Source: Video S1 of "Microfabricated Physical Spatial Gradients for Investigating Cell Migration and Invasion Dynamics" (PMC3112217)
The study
The authors build PDMS microchannels bonded to glass, in which a wide channel narrows through a tapered junction into a small one, and film how different cell types migrate in these confined spaces.

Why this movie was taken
It is a sample multichannel experiment with MCF-10A, a non-transformed human mammary epithelial line used as the non-metastatic cell type. The cells are unlabelled; the image is greyscale transmitted light (10x objective, inverted microscope, 37°C). Many parallel channels lie horizontally in one field: the larger channels (15 µm wide) are on the left, the smaller ones (4 µm wide) on the right, all 10 µm high. The tapers between them differ in steepness; the design uses angles of 1, 2, 3, 7, 15 and 40 degrees. Cells are loaded from the large-channel side. The methods give 2.88 min per frame and about 24 h per experiment; playback is stated as 10000 times real time. No clock or scale bar is printed.

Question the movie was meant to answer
How do these cells move in the channels, and what do they do at tapers of different steepness?

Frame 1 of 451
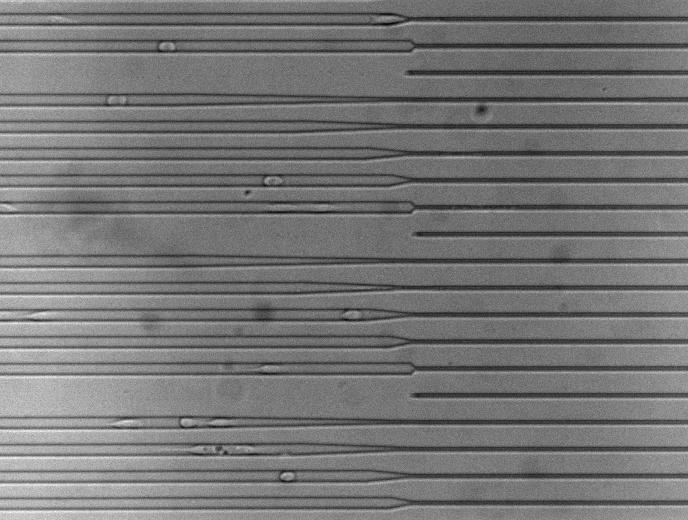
MCF-10A cells are mammary epithelial cells that normally sit in cohesive sheets, but here each lies almost alone in a corridor about as wide as itself. On flat surfaces, such a cell crawls by extending an actin-rich lamellipodium, gripping through integrins and pulling up its rear with myosin contraction. In a 15 µm channel, the walls should restrict this cycle to one axis, leaving two choices: advance or reverse. The taper then asks whether the cell will narrow its body and squeeze its nucleus, its stiffest large part, toward a 4 µm channel, and whether gradual or abrupt narrowing alters that choice.

At the start, the cells are scattered through the large channels in mixed states of spreading. Several are compact, rounded and bright-edged, probably weakly attached or recently settled, though rounding before division would look similar in one frame. Others have already stretched along the channel into spindles, showing that they have adhered and aligned with the walls. One elongated cell already occupies a fairly steep taper, and another sits just short of a gentler one. No cell body is clearly outlined in the small channels, where the walls nearly touch and contrast is poor. Faint mottling lies in at least two of them, beyond an abrupt taper and an intermediate one; each could be a cell already squeezed inside or a long protrusion. Direction cannot yet be judged.

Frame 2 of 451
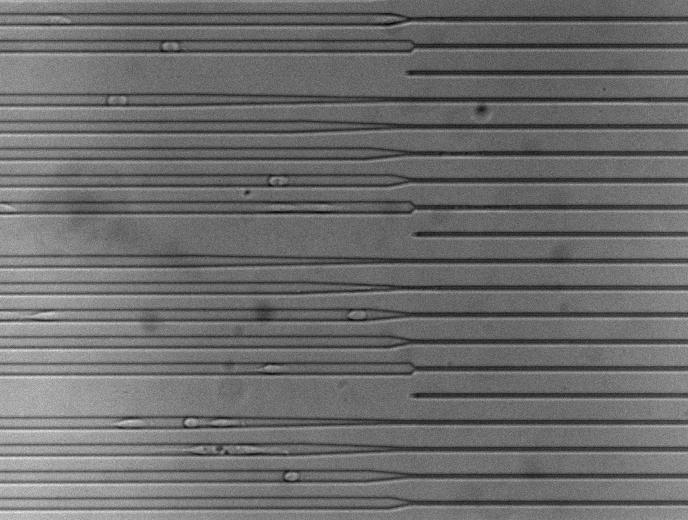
The cells are already biased toward the narrow end. Over one interval (about 3 min), several compact cells in separate channels advance roughly 5 µm that way, judging from the 15 µm channel width, while the channel walls stay put. One compact cell barely moves, as does the long thin spindle in a channel with an abrupt taper, so the motion is not a shift of the whole field. This weakens my suggestion that the rounded cells are merely newly settled: they may be actively crawling with a short, compact body, their thin leading lamella poorly visible. About 2 µm/min is brisk, however, and one step cannot exclude gentle flow pushing loosely attached cells.

The cell in the steep taper does not clearly shift its rear and shows no entry into the small channel. The mottling in two of the small channels persists in place, so it is not a passing flicker and may mark cells already squeezed inside, but one step is too short to show whether it moves.

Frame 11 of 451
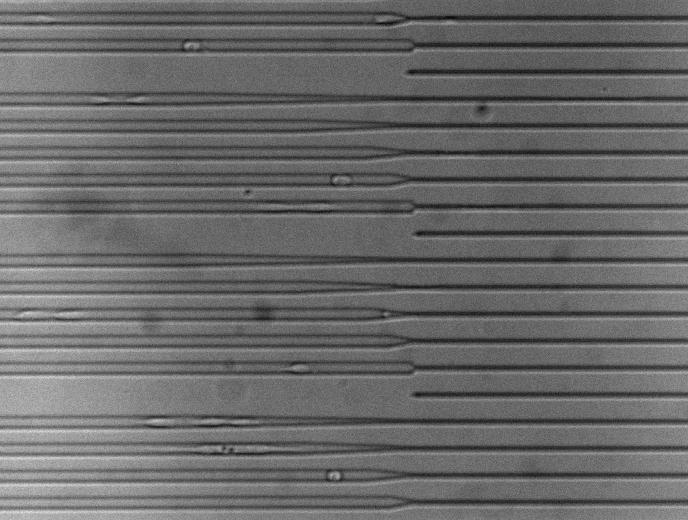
One compact cell was in mitosis: in a gently tapering channel it cleaves across the channel within about 15 min, and by the end of this 26 min interval its daughters have spread into spindles tens of micrometres apart. The actomyosin ring probably pinched a spindle oriented along the channel, and adhesions then re-formed. Rounding therefore has more than one cause here.

Other compact cells are crawling. One advances about 80 µm (roughly 3 µm/min), another about 55 µm, while a third moves forward and then almost stalls. A spindle in another channel backs away from its taper. Such independent speeds and directions make common flow unlikely and suggest self-propulsion.

One fast cell reaches its taper and thins there, leaving a small bright rear, so its body is deforming; passage is not visible. In the steep taper, the resident cell's rear stays about where it was, while a faint streak tens of micrometres into the small channel ahead may be its protrusion.

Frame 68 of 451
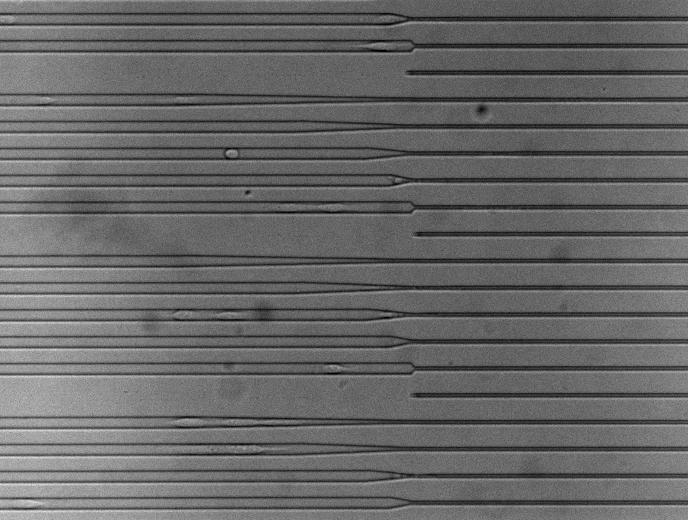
The taper slows every arriving cell, but cells answer it differently. Over these 2.7 h, a compact cell crawls to the mouth of an abrupt taper, rounds against it, pauses for perhaps half an hour, then reverses by nearly 100 µm. It has probably rebuilt its actin front on the opposite side once the nucleus or adhesions gained no purchase ahead. In the steep tapers and one intermediate taper, cells reach the constriction, wedge in and hold. In another intermediate taper, the arriving cell leaves a small bright rear in the narrowing while its mottled front reaches some 45 µm into the 4 µm channel, so it is feeding its body in. The nucleus, probably still in the taper, should be the slow part.

A 4 µm channel can hold a crawling cell: beyond a third intermediate taper, the mottling present from the start shifts some 50 µm farther in, at well under 1 µm/min.

Upstream, crawling is faster: a new compact cell advances steadily at about 2 µm/min, whereas another arrival flattens and backs up. One fast cell slows as it elongates, suggesting stronger adhesion. The mitotic daughters crawl apart in opposite directions, to about 180 µm; elsewhere a close pair advances roughly 200 µm together, possibly coupled.

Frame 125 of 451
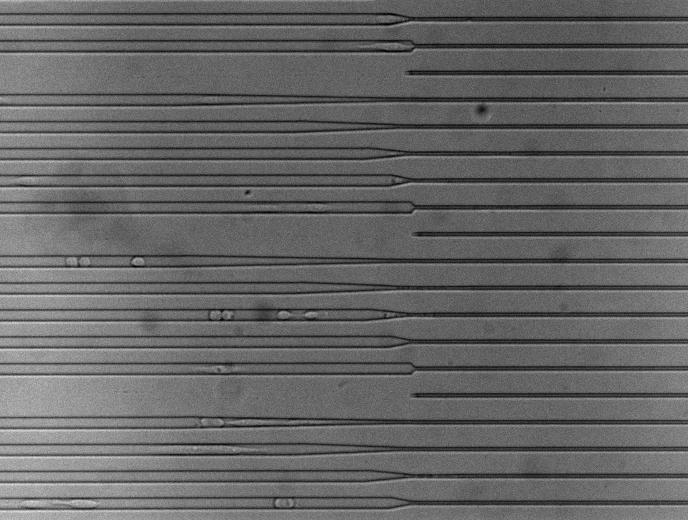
One cell squeezes its body into a 4 µm channel while division dominates upstream. The cell that had wedged in an intermediate taper draws its rear out of the narrowing: by the end nothing is left in the taper, and a mottled body fills roughly the first 70 µm of the small channel. It took about 4 h to get in, probably because the nucleus had to be dragged through.

In the channel with the trailing pair of crawlers, both cells stop being spindles, round up and cleave: the leader's daughters already lie about 35 µm apart, while the follower's still touch. Such close timing suggests the two are sisters sharing a cell-cycle schedule. In a gently tapering channel, a pair enters and advances together until the rear cell also cleaves and its leader rounds, perhaps for mitosis. Every cleavage runs across the channel, so daughters line up along it. Confinement probably orients the spindle through the cell's elongated shape, which predicts the division axis of cells in 3D collagen (PMC4872764).

Contact between cells is transient: elsewhere a leader leaves its partner, becomes compact and runs ahead at roughly 2.7 µm/min. The cell that had been backing off its abrupt taper keeps retreating, about 150 µm, then stops.

Another compact cell reaches an intermediate taper and thins there until its body is hard to see. A cell at another abrupt mouth stays stalled.

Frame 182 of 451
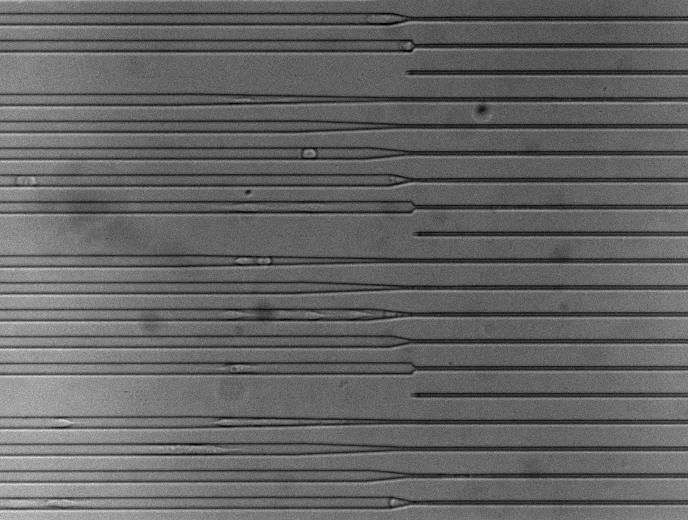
Opposite outcomes now appear at tapers of the same steepness. The cell that squeezed into its 4 µm channel crawls about 40 µm deeper, with its rear now clear of the mouth, though at only some 0.25 µm/min. In another intermediate taper, the compact cell that had thinned from view holds for about 3 h, then re-emerges and retreats at about 2.7 µm/min. A vanished body alone is therefore poor evidence of passage; movement beyond the mouth is better evidence.

In the gentle taper, the compact leader never divides, contrary to my mitosis suggestion. It crawls about 200 µm deeper at nearly 2 µm/min, then backs up roughly 40 µm until it meets the follower, a daughter advancing behind it. Its sister had set off the opposite way. Compression probably weakens the leader's front until myosin contraction at the other end dominates.

A rounded cell in another gentle taper divides: one daughter crawls about 200 µm upstream, while the other re-spreads where it was. Another cell reaches a steep taper within an hour, becomes wedge-shaped and stays nearly two hours. Behind one occupied taper, the recent daughters spread into spindles and form a queue.

At an abrupt mouth, a spread cell contracts into a rounded one as mottling appears tens of micrometres into the small channel ahead. It has probably sent a thin protrusion through, so rounding here need not mean detachment.

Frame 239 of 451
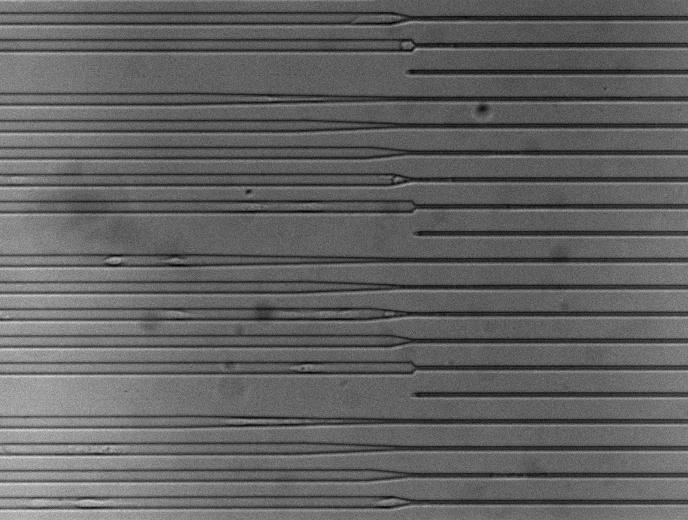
Retreat from the tapers now turns into long-range crawling. The compact cell that emerged from an intermediate taper covers nearly 400 µm upstream at about 2.8 µm/min and leaves the field without turning, so its reversed polarity outlasts the compression that probably triggered it. A flattened cell below a gentle taper also retreats, at only about 0.8 µm/min, perhaps held by stronger adhesions.

In the other gentle taper, the backing leader meets its follower; they press into one compact body, travel back about 150 µm together, then flatten and separate to about 80 µm. The follower thus reverses, probably through contact or pushing, before adhesion breaks.

Narrowing does not repel every cell. Wedged cells hold, and the cell that passed its intermediate taper crawls about 70 µm farther along the 4 µm channel, with a mottled body roughly 100 µm long. It is several times longer than a compact cell in the large channel, as expected if a similar volume is drawn into a narrower tube. The rounded cell at the abrupt mouth stays compact without cleaving, but it keeps a protrusion some 60-90 µm long in the small channel until the end of the interval, when it withdraws it. It is therefore probing the channel rather than merely stuck at its mouth.

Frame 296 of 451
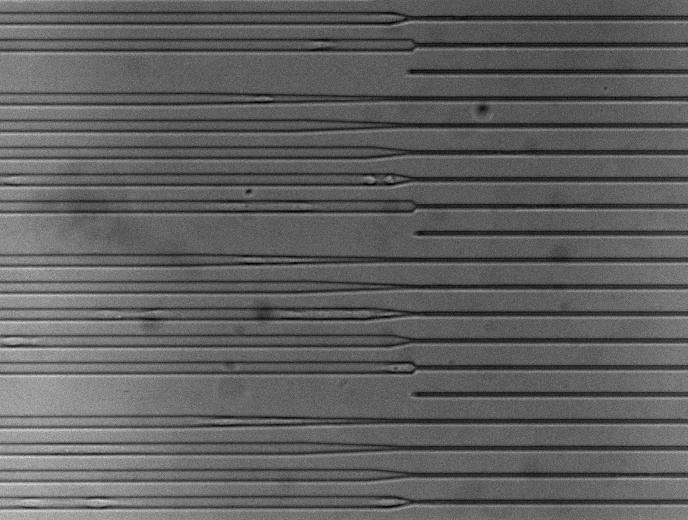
The stalled cells at the tapers are proliferating, and one division is followed by passage. The cell at an abrupt mouth, its protrusion withdrawn, cleaves within about an hour. One daughter backs away about 90 µm. The other rounds at the mouth, shrinks from view within roughly 50 min of cleavage, and reappears as a mottled body that advances through the 4 µm channel, its centre about 90 µm in by the end. Its mother had stalled there for hours, so halving cell and nuclear size may have let it through, perhaps helped by re-polarizing after mitosis.

In two steep tapers, wedged cells also round and divide; one pair re-spreads into the constriction, the other is still compact. Confinement thus stops their advance but not their cell cycle. Mitotic rounding probably releases wedged adhesions, and re-spreading lets each daughter polarize anew.

Reversal is not permanent. The pair in the gentle taper touches again, then the rear cell advances nearly 200 µm at about 1 µm/min. A spindle that had been upstream crawls about 125 µm to another abrupt mouth.

The cell that squeezed through an intermediate taper speeds up, covering some 170 µm of small channel at about 1 µm/min. Its slow step was the entrance, not the narrow channel itself.

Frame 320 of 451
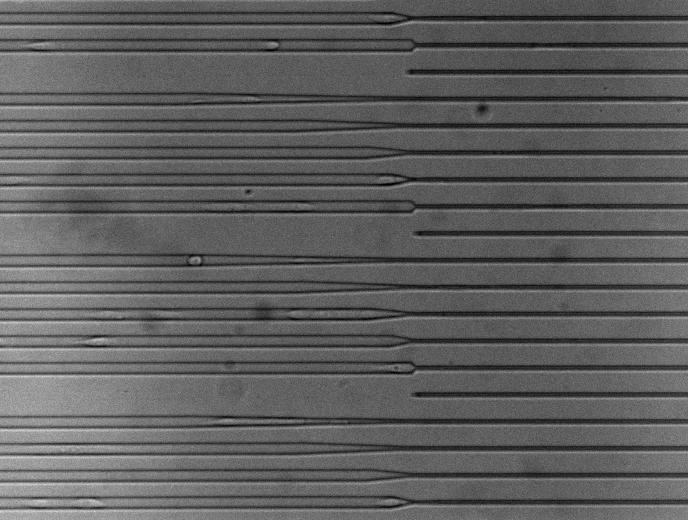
Contact again ends in separation and reversal. In the gentle taper, the follower that had been advancing stops, shortens and rounds within about 10 min, then travels upstream at roughly 2 µm/min, leaving its partner as a thin spindle deeper in. Loss of front adhesions and strong myosin contraction probably let it repolarize away from both neighbour and narrowing. Its bright, rounded form could also herald mitosis, but its steady displacement fits compact crawling and it has not cleaved.

In the steep taper, the compact daughters press together at the constriction, then re-spread into one wedge with no boundary I can resolve. Division therefore does not free this checkpoint; the daughters reoccupy it.

The abrupt mouth shows another outcome, because its two daughters are moving apart. One backs up another 65 µm or so as a new cell comes toward it from upstream, while the other advances some 90 µm farther along the 4 µm channel, at about 1.3 µm/min. In another small channel, the cell that passed an intermediate taper reaches the far edge of the field and leaves, completing its passage. Another arrival in the large channels advances about 100 µm, alternately stretching and shortening, as expected when front protrusion and rear retraction are uncoupled.

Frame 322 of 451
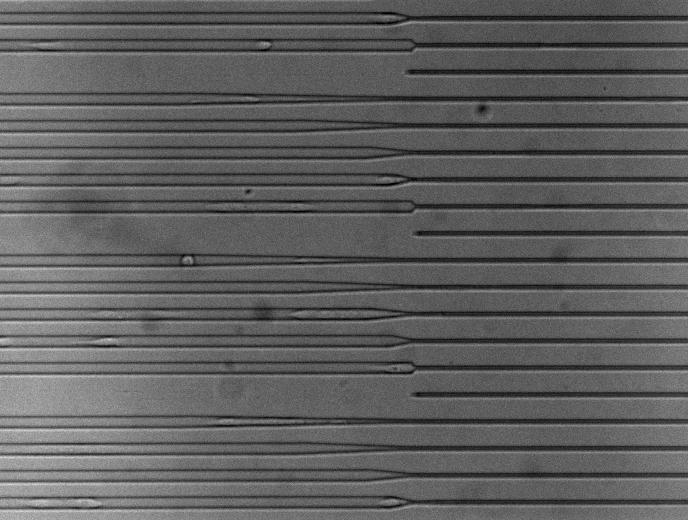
Two retreating cells keep their upstream polarity over these 6 min, in separate channels and without touching a neighbour. The rounded cell that left its partner in the gentle taper backs up about another 10 µm, and the compact daughter withdrawing from an abrupt mouth covers a similar distance. Contact or compression may have started these reversals, but it is no longer needed to sustain them; a stable contractile rear probably does that.

The rounded cell becomes nearly circular and covers less ground in the second step than the first. This leaves mitotic entry open, since cells generally weaken their adhesions as they round for division, but it has not cleaved and two steps cannot establish slowing.

Elsewhere, an elongated cell advances about 13 µm toward its taper while another appears behind it from upstream, so opposite directions still coexist. The cells at the steep and abrupt constrictions hold. Inside its 4 µm channel, the sister of the retreating daughter keeps going forward by several micrometres, so the two sisters hold opposite polarities.

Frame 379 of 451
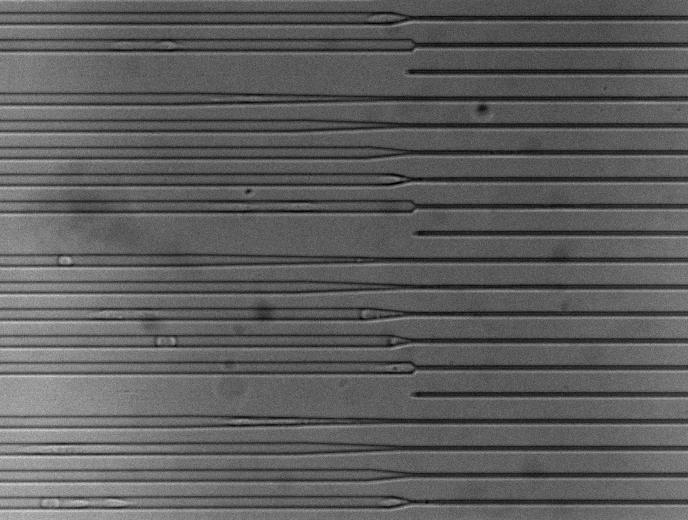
Contact now halts a cell that had kept its reversed polarity. The daughter withdrawing from an abrupt mouth backs up about 130 µm, slows as a cell comes toward it from upstream, then stops when they meet about two hours in. Both flatten and stay side by side, probably because contact suppresses their facing fronts and junctions form. Its sister meets no such obstacle in the 4 µm channel: it crawls on at a little over 1 µm/min and leaves the field at the far end.

The rounded cell in the gentle taper is also unobstructed. Over 2.7 h it travels another 160 µm or so upstream, first near 0.5 and later about 1.3 µm/min, without cleaving, which argues against my mitosis suggestion and for compact crawling. Its former partner creeps tens of micrometres deeper.

The fastest cell advances about 380 µm at a steady 2.3 µm/min and reaches its steep taper, while its follower shortens into a barrel, perhaps for division. Far upstream of another occupied steep taper, a cell rounds and cleaves, so division continues away from the constrictions too. In an intermediate taper, a long body retracts its rear by about 90 µm, packing against the constriction. Specks just beyond two steep mouths could be protrusions.

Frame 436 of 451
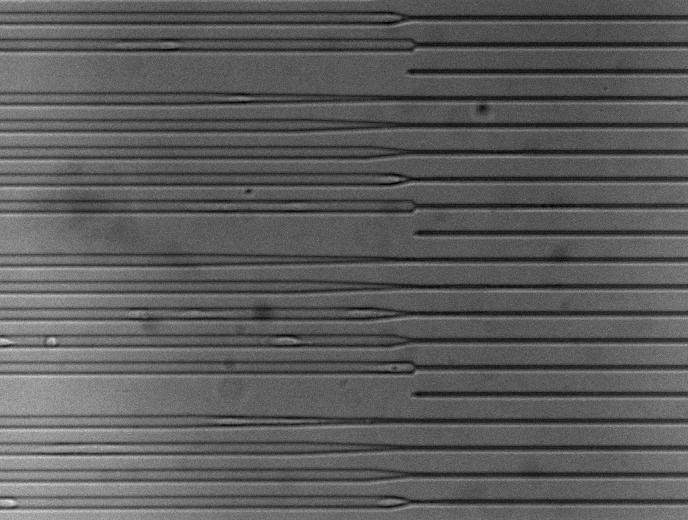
Division and reversal now turn one channel's traffic around. The barrel-shaped follower behind the fastest cell does divide, supporting my earlier suggestion: within about half an hour it has become two spindles, and both daughters then crawl upstream, 170-190 µm at roughly 1.3 µm/min, rounding up on the way. Mitosis probably erases the mother's polarity, and the daughters happen to choose, or impose on each other, the same direction. The fast cell itself holds at the steep taper for over an hour, stretches backward, then retreats about 130 µm, quickening toward 2 µm/min. It has no neighbour pressing on it, so the narrowing itself probably triggers this.

The rounded cell in the gentle taper re-spreads into a spindle and leaves upstream, consistent with crawling. Its partner thins deep in the taper, and faint mottling creeps on until it straddles the entrance of the small channel, so it is probably beginning to enter. Other wedged cells hold, one lengthening again at an intermediate taper. The speck beyond one steep mouth is gone, fitting a retracted protrusion or debris. In another channel, two cells divide or have just divided and their group drifts upstream out of the field, another reversal without contact with a taper.

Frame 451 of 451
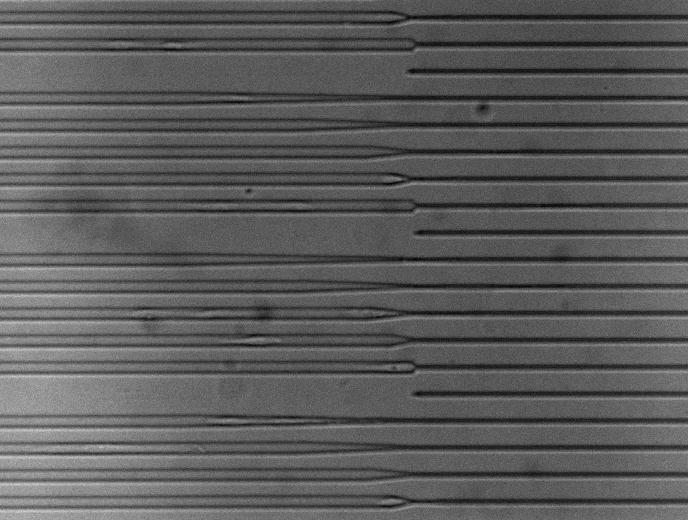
Retreat ends in two different ways within one channel. The fast cell that turned back from its steep taper moves upstream another 25-30 µm in about 9 min, contracting from a spindle into a barrel. It then slows, stretches out again within the next 10 min or so and holds for the last 20 min. Re-spreading probably rebuilt adhesions at both ends, so neither end wins. Reversed polarity is therefore not always long-lived. The daughters of its former follower keep theirs: the leading one leaves the field, and the rounded one follows it out at about 2.3 µm/min, faster than before.

Near a gentle taper, a small curved fold appears beside a flat spindle and shifts back slightly, perhaps a membrane ruffle at its edge, though debris is possible. The wedged cells and the pair in contact barely change. Mottled bodies still lie in several 4 µm channels, hardly moving.

Over about 21.6 h, these MCF-10A cells crawl, divide and reverse readily. Most that meet a taper stall or turn back, but at least two get fully through: one squeezed through an intermediate taper, and one daughter entered just after division at an abrupt mouth. Non-transformed cells can therefore pass a constriction far narrower than a spread-out cell; the entrance, not the narrow channel, is the slow step.

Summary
MCF-10A cells crawl along one axis in channels about their own width, probably by actin-driven protrusion and myosin-driven rear retraction. At first, compact cells advance toward the tapers at roughly 2-3 µm/min, in different directions and at different speeds from elongated neighbours, which argues for self-propulsion. By 3.2 h, several have reached a taper and wedged, and one has turned back from an abrupt mouth. By about 6 h, one has drawn its whole body through an intermediate taper into the 4 µm channel; it then crawls to the far edge, leaving at about 15 h. Cells divide along the channel axis from the first half hour, with a cluster of divisions near 6 h. Reversals become common by 8.7 h, and one cell that turned back travels nearly 400 µm upstream by 11.4 h. Between about 11.4 and 14.2 h, cells held at steep and abrupt tapers round up and divide; some daughters settle back into the constriction, but one at an abrupt mouth enters the small channel and leaves at about 17.6 h. Contacting cells stop, separate or reverse through about 18 h. Near 21 h, a cell held for over an hour turns back from a steep taper, then re-spreads and stalls by 21.6 h. Narrowing thus delays, redirects or sometimes admits cells without visibly stopping division.

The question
The movie answers it mostly. Cells advance, stall, reverse, divide and occasionally pass (frames 11, 68, 125, 239, 296). Passage is clear in two channels. At an intermediate taper, a cell feeds its front in by frame 68, is wholly inside by about 125-150, and crosses the small channel by 311; the authors show this same channel separately as a permeating cell (Video S5). At an abrupt mouth, one daughter goes in soon after division and crosses by about 370. Squeezed bodies are hard to see in single frames, but their mottling moves steadily; other small channels, including one beyond a gentle taper and one beyond an abrupt one, hold such bodies from the start. In gentle tapers, cells go deep, become thin and often back out (182-320); one seems to be entering at the end. Steep tapers hold wedged cells for hours (68-451) or turn them back (436), with no full passage seen. Another intermediate taper turns a cell back after about 3 h (182). Too few cells meet each angle to rank steepness effects.

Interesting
1. Entry is the slow step. The cell at the intermediate taper needs about 4 h to pull its body in, then speeds from about 0.25 to about 1 µm/min in the 4 µm channel. At an abrupt mouth, a cell stalls for about 8 h and probes with a long protrusion, yet its daughter is inside within about an hour of cleavage. Halved nuclear size could explain that, but it is one case, and daughters in two steep tapers did not pass. Label nuclei, compare entry before and after division, and arrest the cell cycle.

2. Some reversed cells keep going far from the taper or neighbour, while another soon stalls. Polarity may have a memory of variable length, perhaps held by a contractile rear. Compact cells also often travel faster (about 2-3 µm/min) than flattened ones (one at 0.8). I am confident of the behaviour, not the cause; a chemical gradient could contribute. Track a Rac or RhoA reporter, image paxillin and myosin, or inhibit ROCK.

3. Division along the channel is followed by different choices: early daughters separate in opposite directions, late ones both go upstream, some reoccupy the constriction, and one pair splits, one daughter passing and one retreating. Mitosis may reset polarity, with contact or geometry biasing the outcome. The divisions are clear, but the sample is small. Label centrosomes, compare many sister pairs by position, and block E-cadherin.

